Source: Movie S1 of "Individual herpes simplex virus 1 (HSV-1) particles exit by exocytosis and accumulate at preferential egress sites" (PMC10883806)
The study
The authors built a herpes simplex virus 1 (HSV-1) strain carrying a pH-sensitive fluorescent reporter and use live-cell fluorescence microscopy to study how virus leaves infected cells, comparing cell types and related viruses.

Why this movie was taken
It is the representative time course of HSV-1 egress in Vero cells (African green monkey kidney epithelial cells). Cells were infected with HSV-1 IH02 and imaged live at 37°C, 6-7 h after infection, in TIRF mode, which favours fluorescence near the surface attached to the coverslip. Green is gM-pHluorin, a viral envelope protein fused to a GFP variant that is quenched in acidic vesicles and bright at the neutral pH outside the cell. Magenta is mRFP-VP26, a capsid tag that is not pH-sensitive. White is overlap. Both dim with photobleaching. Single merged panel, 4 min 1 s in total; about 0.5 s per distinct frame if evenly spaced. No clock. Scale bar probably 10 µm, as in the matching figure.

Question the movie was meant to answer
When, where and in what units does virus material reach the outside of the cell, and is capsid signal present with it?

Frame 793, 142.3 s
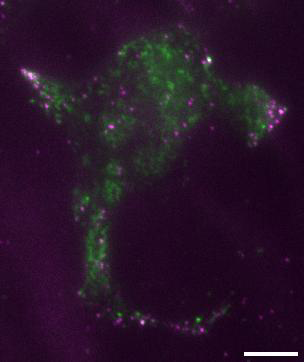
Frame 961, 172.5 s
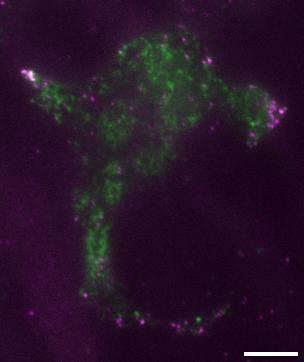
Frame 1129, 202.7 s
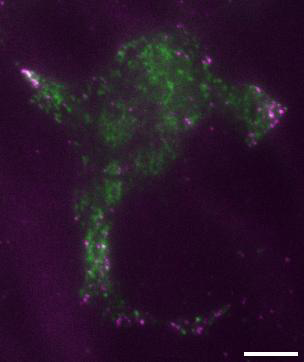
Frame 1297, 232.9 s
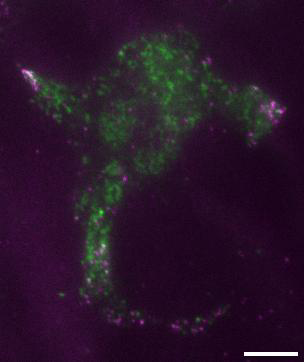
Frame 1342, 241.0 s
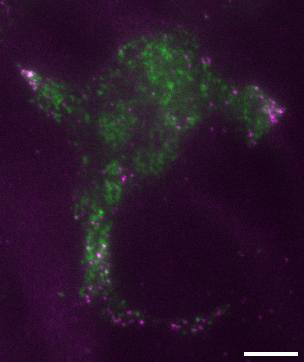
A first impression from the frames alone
The left protrusion sorts itself: capsid and bright gM concentrate into a narrow tip streak. Seen: at 0 s bright gM and two-marker spots are spread across the fan-shaped protrusion. From about 124-137 s, and clearly by 186 s, both markers form a nearly continuous narrow streak at the tip, while the base keeps a dim gM network with few capsids. The right-hand protrusion does not condense like this. Inference: released virions may be swept or capped toward the tip by surface flow, or the tip may become the dominant fusion outlet. Narrowing or retraction of the tip would also crowd them.

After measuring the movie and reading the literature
Virus capsids gather at one protrusion's tip
In one protrusion of one infected cell, capsid-tagged herpes particles refill the tip over about a minute and then settle, while the brightest older spots at its base stay put and fade, which fits delivery along the protrusion better than a sweeping of released virus, although too few particles could be followed to prove it.

Herpes simplex virus leaves Vero cells mainly at protrusions. The first reader saw one protrusion, on the left, end the movie with capsids in a narrow streak at its tip, and proposed sweeping of released virions, a new outlet, or thinning.

What could not be tested comes first. There is no membrane, microtubule or motor label, only one protrusion does this, and too few particles can be followed for a firm statement about direction.

The capsid change is real. The tip's share of capsid signal goes from 0.42 to 0.30 and then to 0.68, and its absolute signal more than doubles between low and peak despite bleaching. The right protrusion does not do this. The tip first empties and then refills between about 85-105 and 160 s, so this is not steady sorting. The gM recovery is modest, 29-50% depending on leakage correction, and stays below its starting level.

Sweeping is not supported. Of nine capsid spots at the base, five stay within two pixels and fade where they are; the other four fade too far to follow. Moving particles lean tipward at all six tracker settings, from 2 against 1 to 8 against 0, but only one setting is significant, and the non-condensing right protrusion leans the same way. Shaft correlation is tipward at 90-150 s, yet balanced earlier, baseward at 150-181 s, and baseward inside the tip at 120-150 s. Tip capsids then settle. Delivery along the protrusion plus fading of old spots is therefore my preferred reading, at about 65%. Some slimming of the protrusion, or return of the tip's own particles to the lit layer, remains possible.

Release at the tip is open. Tip capsids carry more gM signal than those over the cell body, but in all four rises inspected gM rises together with capsid, not as a clean jump on a parked capsid. The authors mark no exocytosis in this tip and four events in the right protrusion.

The source paper already reports transport to and accumulation at protrusions, and argues against movement after release. A follow-up places Rab6a vesicles at the same sites, and PRV work describes transport, pause, fusion and immobility. What remains new is a minute-scale refill of one tip in one cell; 0 of 3 other movies can test it.

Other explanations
(a) Released virions swept or capped tipward by surface flow: about 8%. Against: 5 of 9 base spots immobile, 4 of 9 not followable; PRV virions are reported mostly immobile after exocytosis (PMC4256261); the source paper argues against post-exocytosis movement. A neck pool (26-36 px) close to the tip could have shifted and is not excluded.
(b) Narrowing, or a change of tip contact with the coverslip, as main cause: about 15%. For: tip gM full width falls from 12 to 7-8 px (10 to 9 by 90 s), and gM also rises. Against: distal outline nearly fixed and fixed-threshold shrinkage partly bleaching; capsid signal more than doubles where gM rises 29-50%. The refuting test, a neutral membrane marker, does not exist here.
(c) Return of the tip's own earlier particles out of the TIRF layer, or a local reshuffle from the neck, rather than new supply: about 10%. For: the tip was capsid-rich at 0-55 s, then emptied. Total protrusion supply cannot be settled with the noisy bleaching reference.
(d) Bleaching alone: about 2%; it cannot raise absolute tip signal.
Add-on, not exclusive: the tip became a fusion outlet, 20-25%. For: capsid peaks at the tip have gM/capsid 0.66-0.74 against 0.22-0.36 in the soma. Against: 0 of 4 tip rises inspected (124, 137, 149, 186 s) show a clean gM jump on a parked capsid; in all 4 the capsid rises with gM, though the 112-s exemplar also gains red at its jump, so the test is imperfect. The authors mark 0 events in this tip.

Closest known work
Nearest: PMC10883806 (source, opened): same cell; already reports transport to, and accumulation at, protrusion tips. Left as new: only the minute-scale emptying and refilling of one tip.
PMC11406995 (opened, passages): HSV-1 and Rab6a vesicles accumulate at the same Vero corners and extensions, Rab6a also without infection; no minute-scale refill in the passages read.
PMC4256261 (opened, passages): PRV in PK15: directed transport, pause, fusion, then mostly immobile; different virus and cell, no tip clusters.
PMC10002666, PMC4959669, PMC11023632, PMC7302734: seen in search results only. Mingo et al. is cited by the source but was not found.

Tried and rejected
Drift and repeated frames. Sweeping of base spots: 5 of 9 followable. Narrowing as sole cause. Sustained gM step search: recovers clear events elsewhere (112, 142, 211 s) but in the crowded tip returns mainly arrivals. Track direction repeated over 6 settings, both protrusions and reversed time: same lean, mostly not significant; the looser count in a check included slow drifts of long tracks and is not relied on. gM autocorrelation did not separate mobile from fixed gM. Total capsid in S3 says nothing about tips.

